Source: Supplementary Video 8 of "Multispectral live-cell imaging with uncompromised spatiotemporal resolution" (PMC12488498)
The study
The authors build an eight-camera detection module and an iterative spectral unmixing program (RLSU) that computationally assigns mixed fluorescence to individual fluorophores, and use them to film several labels at once in living cells.

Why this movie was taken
It is a volumetric timelapse with the module on an oblique-plane light-sheet microscope. The cells are live human U2OS cells transfected with the ColorfulCell plasmid, which encodes six fluorescent proteins: TagBFP (nucleus), Cerulean (plasma membrane), mAzamiGreen (mitochondria), Citrine (Golgi), mCherry (endoplasmic reticulum, ER) and iRFP670 (peroxisomes). No drug treatment is mentioned. Left: six unmixed channels; top row nuclei (blue), plasma membrane (paler blue), mitochondria (red); bottom row Golgi (green), ER (orange-brown), peroxisomes (magenta). Right: merge of all six, with nuclei labelled in purple. Display colours are not the proteins' emission colours. Views are probably top-down maximum projections, as in the related figure. The printed clock runs from 0 to 441 s over 50 frames, about 9 s apart. The scale bar length is not given for this movie (10 µm in the related figure).

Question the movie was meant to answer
What does each of the six channels show, and how do the structures and signals in each behave over time?

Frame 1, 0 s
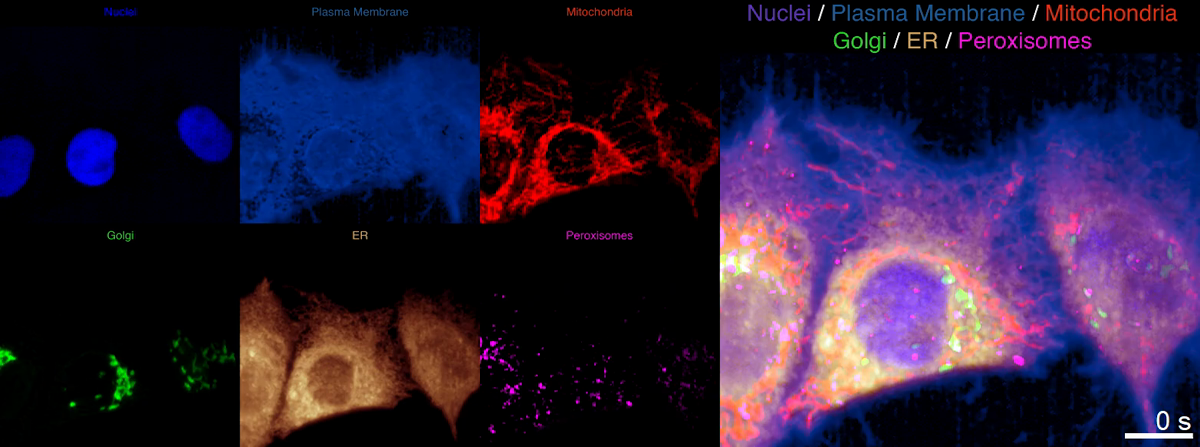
Three U2OS cells, a flat adherent osteosarcoma line, are in interphase at the start, with smooth-edged TagBFP nuclei and no condensed chromosomes. The left cell is only partly in view. The right nucleus is oval, whereas the middle one is indented on the side facing the Golgi, probably pressed in by the crowded Golgi and centrosome region there. The Cerulean-marked plasma membrane spreads into thin, ragged-edged lamellae on one side, while the middle cell's opposite edge is a smooth concave arc, a shape typical of an edge under tension between adhesions. The membranes of neighbours meet or overlap; beside the left cell's tip a small pocket of lamella holds almost no organelles. The mCherry-marked ER is brightest around the nucleus, where the cell is thickest, and fades into the lamella.

mAzamiGreen mitochondria crowd around the middle nucleus and send thin tubules outward, a connected rather than fragmented network. The Citrine-marked Golgi sits as a ribbon-like cluster in the nuclear indentation, probably near the centrosome where microtubules gather it; in the right-hand cell it is more dispersed. iRFP670 peroxisomes are separate dots throughout the cytoplasm; those over the nucleus probably lie above or below it in projection.

In other mammalian cells, motors carry mitochondria and peroxisomes along microtubules, ER tubules contact both, and the Golgi receives ER cargo and sends much of it on to the membrane. With no drug mentioned, the movie follows these compartments' ordinary behaviour over seven minutes. A single frame cannot yet show movement.

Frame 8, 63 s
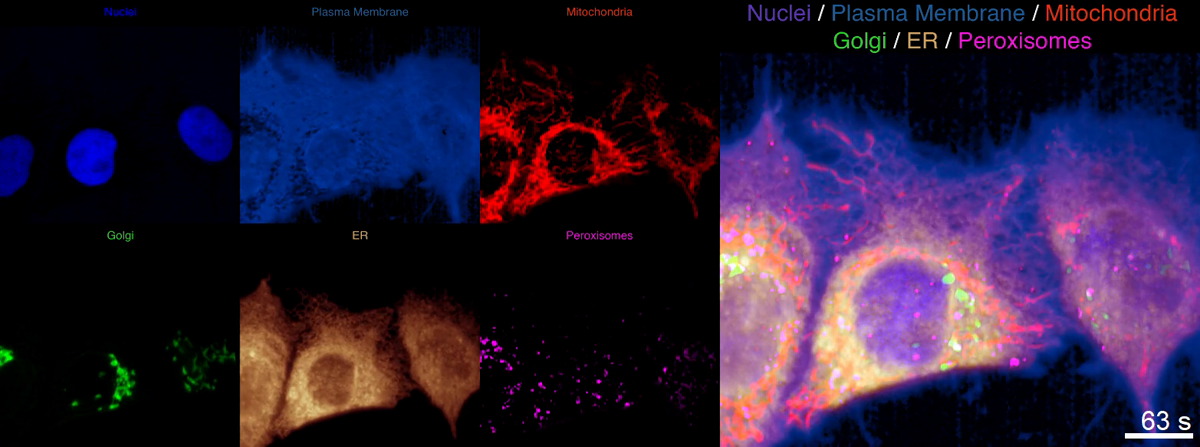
Mitochondria at the thin periphery are being reshaped within tens of seconds, while the cell bodies stay put. In the lamella between the left and middle cells, the outermost mAzamiGreen tubule begins nearly straight. One end kinks within about 20 s, has turned toward the cell edge by 36 s, and forms a clear hook by 63 s. The tubule below it also bends at its far end, but most of its length holds its position. Probably a kinesin or dynein pulled the free end along a microtubule while the rest stayed anchored; buckling under compression, or drag from a moving ER tubule, could also do this. No fission or fusion is clearly resolved.

Around these tubules the ER forms a fine mesh whose links shift, though single junctions are hard to follow. Many peroxisomes, including a pair near the left cell's tip, barely move, so most are probably tethered or between motor runs. The nuclei, Golgi clusters and concave edge show no clear change.

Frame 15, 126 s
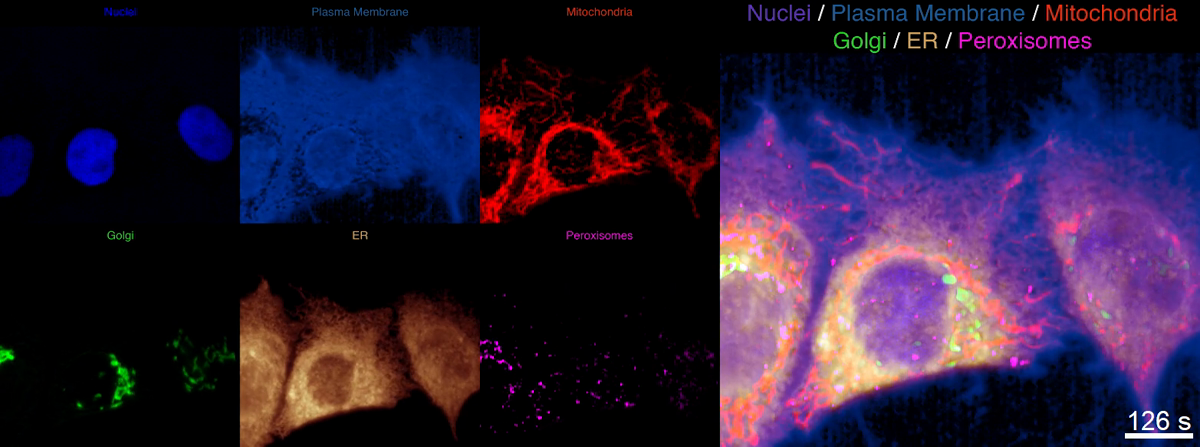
The right-hand cell is remodelling its free edge by repeatedly extending and withdrawing membrane. Around 72 to 81 s, short Cerulean-marked fingers stand in the notch beside the middle cell, then largely disappear by 90 s. From about 99 s, a ragged, fan-like sheet reaches beyond the right cell's former margin and by 126 s has pushed out by roughly a quarter of a nuclear diameter. Actin polymerising against the membrane probably drives this. Because actin is unlabelled and the faint streaks outside the cells blur the sheet's limit, its exact extent is uncertain.

Just behind this edge, a thin mitochondrial strand, present in the mAzamiGreen channel but not distinct in the ER channel, changes from curled at 90 s to nearly straight by 108 s, pointing toward the middle cell, and then holds that line. It is probably pulled along a microtubule; no link to the protrusion is shown.

The nuclei, main Golgi clusters and concave edge keep their positions, so this is local activity at the edge, without cell migration. Only a small detached Golgi element in the middle cell moves, creeping toward the main cluster until about 100 s, a direction that dynein-driven transport would give.

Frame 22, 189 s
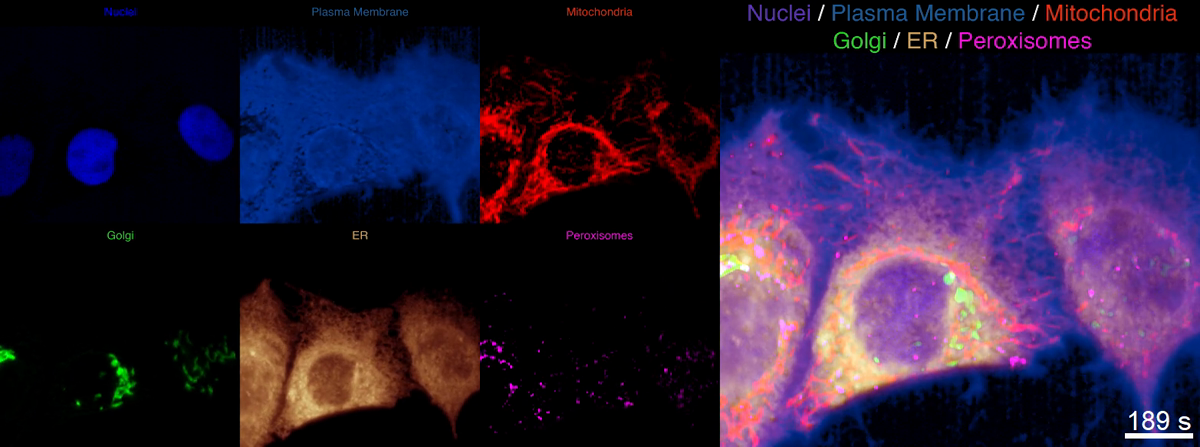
An outlying mitochondrion comes apart while the right-hand cell's free edge keeps cycling. In the lamella between the left and middle cells, the outer mAzamiGreen tubule is interrupted near its tip by 126 s; the gap then widens as the inner piece shortens toward the cell body by 153 to 162 s, leaving a small fragment at the tip. Fission followed by retraction would explain this, though a thread too thin to detect could still join the pieces. Near the left cell's tip, one iRFP670 peroxisome creeps outward toward the stationary pair, an exception to the local jiggling seen elsewhere.

The Cerulean-marked fan seen at 126 s gives back only part of its gain by about 171 s, so a lower margin remains beyond the original edge. From about 153 to 162 s thin fingers also line the middle cell's nearby lamella. On the right cell's flank, membrane encloses a small dark gap at 171 to 180 s that fills by 189 s, probably as fingers merge into a sheet. This fits cycles of actin assembly and retraction, though actin itself is unlabelled.

The strand behind the right cell's margin reaches further into the lamella by 162 s, and by 171 to 189 s its end forms a loop. Motors probably pull it along microtubules.

The organelle-poor pocket beside the left cell's tip changes outline but persists. Cerulean in it is dimmer than in the neighbouring lamella yet far above the outside, so it is probably thin or single-layered lamella and not a hole. The nuclei and main Golgi clusters remain in place.

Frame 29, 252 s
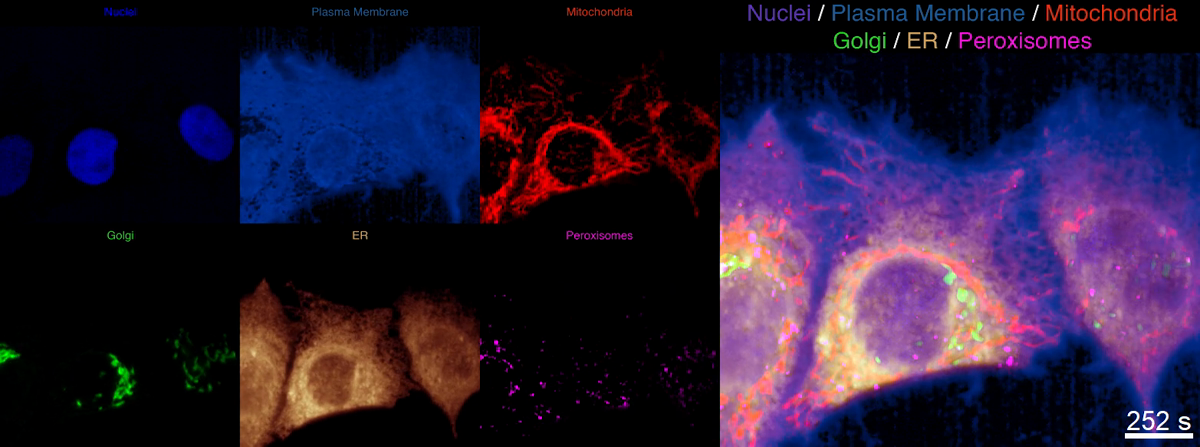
The right-hand cell's protrusion and the mitochondrial strand behind it are now moving independently. Cerulean-marked membrane pushes out again as a ragged fan by about 198 s and reaches furthest near 216 s; its margin changes shape, with an angular corner at 207 s and a pointed one at 234 s, without steady advance. The middle cell's fingers are conspicuous around 216 s but much reduced by 234 s. These short-lived extensions still fit local actin assembly and retraction.

The strand's loop has collapsed by 198 s into a short bright piece, and by 216 to 234 s only a short piece and a dot remain clear near the margin. It has probably been pulled back or broken up, though it may simply have thinned below detection, so fission is not established. By contrast, the mitochondrial tubule in the middle cell's neighbouring lamella keeps its place, probably tethered.

The organelle-poor pocket beside the left cell's tip widens, largest here by about 225 to 234 s and still open at 252 s, as the mitochondrial remnant that bordered it fades. Organelles are probably withdrawing from a thin stretch of lamella. The travelling peroxisome arrives beside the pair near this tip by about 216 s and stops, probably ending a slow microtubule-based run. The ER mesh between the middle and right cells persists, and the nuclei and main Golgi clusters hold their positions.

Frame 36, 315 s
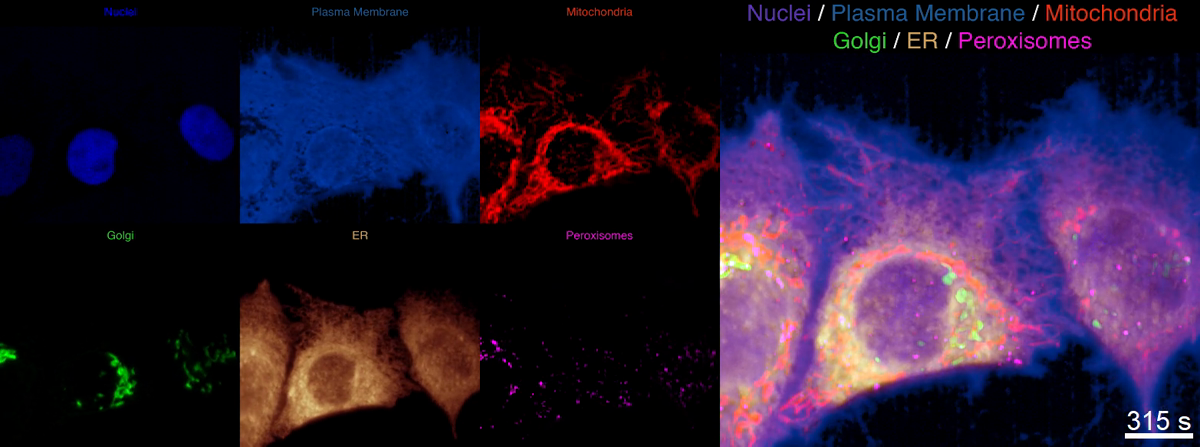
The mitochondria in the lamella between the left and middle cells are flexing around fixed points rather than travelling far. The thick mAzamiGreen tubule there is curved at its outer end at 252 to 261 s, straightens by 270 to 279 s, bends slightly again near 288 s and is straight once more by 306 to 315 s, in nearly the same place throughout. A shorter tubule just above it swings down until its end meets the thick one around 279 s, then lies apart again by 288 s. Motors pulling on partly tethered tubules, or ER moving alongside, would probably produce this; the brief branched shape may simply be a crossing, so fission or fusion is not established.

Membrane protrusion remains brief and local: one long Cerulean-marked finger rises from the middle cell's edge, clearest at 261 s, persists as it changes angle through 279 s and is lost by 288 s. Others then form around the left cell's tip, and the right cell's fan ends the interval as a rounded lobe at 315 s. The organelle-poor pocket beside the left cell's tip stays open throughout, close to its widest. Nearby, the peroxisomes stay put, as do the nuclei and main Golgi clusters.

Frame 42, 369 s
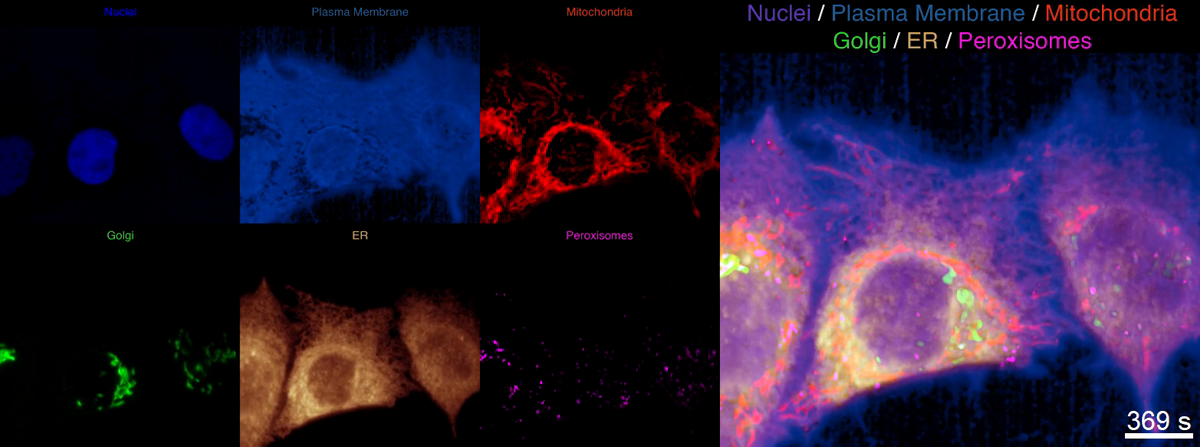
The right-hand cell changes the form of its protrusion without a clear net advance. Its rounded Cerulean-marked lobe at 315 s becomes a pointed peak by about 342 s, while its flank toward the middle cell draws back and the broad sheet below persists to 369 s. Actin assembly probably became concentrated at the peak while this flank withdrew. The middle cell's edge fingers also become less distinct, but rising haze outside the cells makes their full retraction uncertain.

In the middle cell's adjacent lamella, the mitochondrion that had kept its place develops a gap: a single thick body until about 351 s, it is two compact pieces by 360 s and still at 369 s. The pieces remain side by side, so this is the best candidate yet for fission, although a thin link below resolution or a change of focus within the projection cannot be excluded.

Behind the right cell's margin, wispy ER-like strands reach into the lamella from about 342 s and shift between frames. This probably reflects ER tubules extending along microtubules. The brighter mitochondrial strand nearby shortens to a compact spot by about 333 s and stays so; it may have retracted or turned end-on.

The organelle-poor pocket beside the left cell's tip remains open. Nuclei and main Golgi clusters hold position, so remodelling remains peripheral.

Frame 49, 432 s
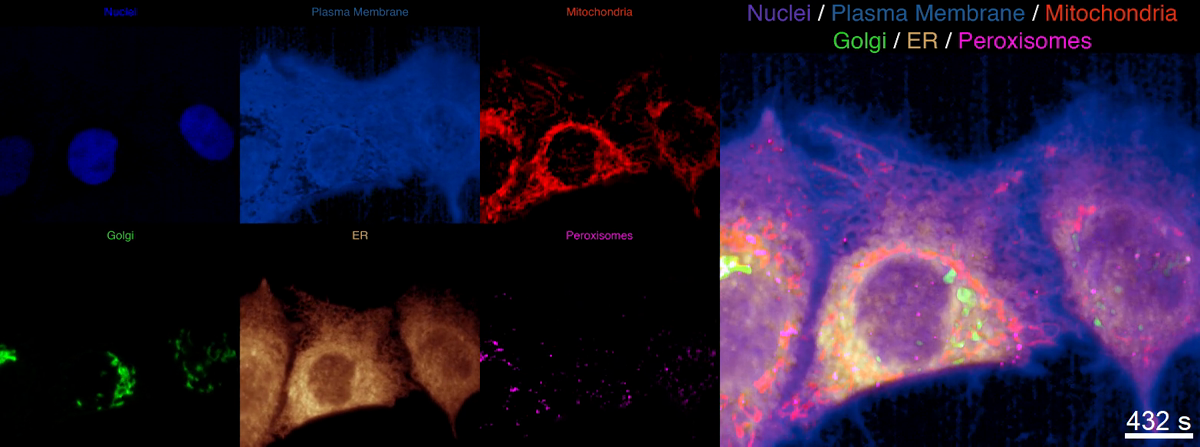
The right-hand cell's protrusion collapses and is replaced by a broader, frilled front, without clear net advance in this interval. Its Cerulean-marked peak sharpens to a point at 378 s, then drops to a blunt, wide margin by 387 to 396 s, so withdrawal takes only about 10 to 20 s. At 414 s a curled wisp appears just beyond the margin, and by 423 to 432 s small fingers fringe the front and its flank as the margin regains most of the lost ground. Actin assembly has probably moved from one focus to several. The wisp could be a ruffle or a thin finger whose base is too faint to see, but haze outside the cells makes its link to the margin uncertain.

The compact mitochondrial spot behind this margin stays nearly in place, so the edge turns over without dragging it along. The two halves of the mitochondrion in the middle cell's adjacent lamella also stay put and remain separated at every time point, which strengthens the case for fission over a momentary blur. Several peroxisomes projected over the right nucleus also barely move, consistent with tethering. Nuclei and main Golgi clusters remain fixed, as does the middle cell's concave edge. Over these seven minutes, remodelling is concentrated in the membrane margins and peripheral organelles.

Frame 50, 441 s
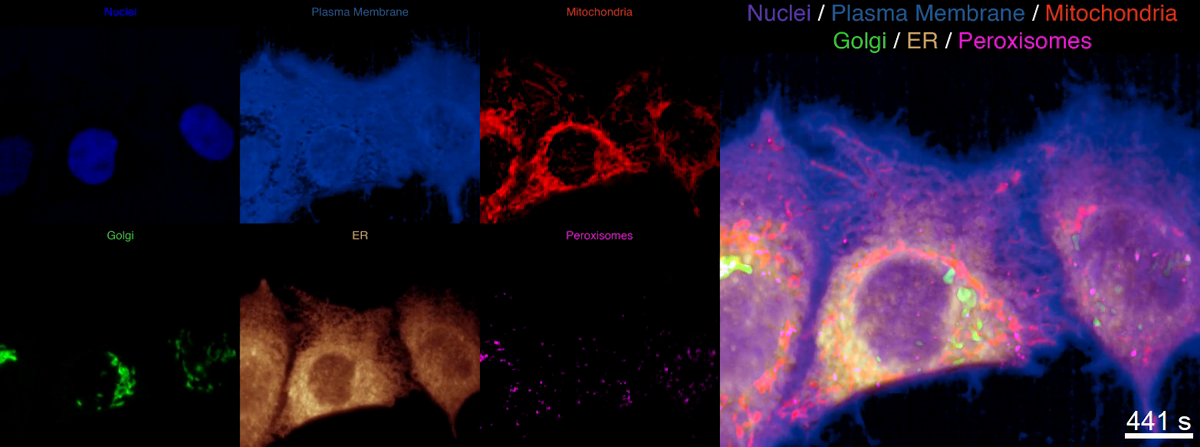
The cells end the movie with their overall organisation intact and only small organelles changing over the last 9 s. Between the middle and right cells, the fine strands and loop of ER or mitochondria shift slightly in their thin lamellae, while the larger mitochondrial tubules and Golgi elements beside them hold position. The two pieces of the divided mitochondrion in the middle cell's lamella still lie side by side without rejoining. Two iRFP670 peroxisomes projected over the right nucleus become elongated without travelling, probably short tethered jiggles or changes in orientation. Another, near that cell's tapered tail, brightens in place, but haze fell between these frames, so this need not mean more protein.

Clearer contrast shows small Cerulean-marked fingers still fringing the middle and right cells' free edges. The right cell's main lobe ends further out than it began, by about a tenth to a fifth of a nuclear width, nearly all of it gained in the extension at 99 to 126 s.

Across the movie, nuclei and main Golgi clusters serve as stable landmarks, mitochondria and ER flex mainly at the periphery, most peroxisomes that can be followed stay local, and membrane margins turn over fastest, probably through actin assembly and withdrawal.

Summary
Three interphase U2OS cells keep their overall layout for 441 s while their thin margins and peripheral organelles keep remodelling. The nuclei and main Golgi clusters hold position, and the middle cell's concave edge persists, probably under tension between adhesions. Peripheral mitochondria flex around apparently fixed points: one tubule hooks by 63 s, and another straightens by 270 to 279 s. Motors acting on partly tethered tubules would explain this, although neither motors nor microtubules are labelled. Two mitochondria also come apart: the outer tubule near the left cell from 126 to 162 s, and a thick one in the middle cell's lamella from 360 s to the end. The ER keeps a dense perinuclear region and a peripheral mesh whose fine strands shift. Most peroxisomes that can be followed stay local, but one creeps toward the left cell's tip and stops there by about 216 s.

The plasma membrane changes fastest. The right cell extends a fan at 99 to 126 s, gives back part of it, pushes out again near 216 s, and forms a peak by 342 s that collapses at 378 to 396 s and is replaced by a frilled front by 423 to 432 s. Local actin assembly and withdrawal probably drive these cycles. The lobe keeps a modest net gain from its first extension, about a tenth to a fifth of a nuclear width; later cycles add no clear advance.

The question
The movie answers partly. TagBFP marks nearly stationary nuclei, the middle one indented beside the Golgi, and Citrine marks Golgi clusters that stay in place while small elements change shape and one detached element creeps toward its cluster before about 100 s. mAzamiGreen shows mitochondrial tubules that bend (0 to 63 s, 252 to 315 s) and sometimes separate. mCherry shows a persistent ER with a shifting mesh. iRFP670 shows mostly local peroxisomes; in other mammalian cells only about 5% made fast, microtubule-dependent movements [PMC5888202]. Cerulean shows margins that turn over (99 to 126 s, 378 to 432 s).

Position and shape are clearer than signal level. The nuclear TagBFP signal in the middle cell falls to about half between 0 and 441 s and peroxisome dots weaken by about a third, while membrane and Golgi signals change little; this is probably bleaching and need not mean protein loss. Fission is likely but not proven for the two separating mitochondria. Fusion, contacts and fast transport are unresolved at 9 s intervals in probable projections.

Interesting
1. Membrane edges turn over without dragging nearby mitochondria (378 to 432 s). The organelles may be held by microtubules or other tethers, separate from the actin-rich margin. I am moderately sure of the uncoupling but not its cause. Co-labelling actin and microtubules, then inhibiting Arp2/3 or depolymerising microtubules, would test it.

2. An organelle-poor pocket beside the left cell's tip is present from the first frame to the last, is widest between about 225 and 360 s, and shrinks afterwards. Cerulean still covers it, dimmer than the nearby lamella but far above the outside, which favours a thin or single-layered lamella over a hole between cells. I am confident it persists, less so of its structure. A cytosolic volume marker and side views through the volume would test this.

3. The middle cell's Golgi is a compact cluster, while the right cell's is dispersed throughout. This could reflect cell-cycle stage, since in human RPE1 cells the Golgi is compact in G1 and spreads around the nucleus through S and G2 [PMC7290758], or microtubule organisation or expression load. The difference is clear, but only a few cells are seen. Staining endogenous Golgi, centrosome and cell-cycle markers in many transfected and untransfected cells would test these explanations.

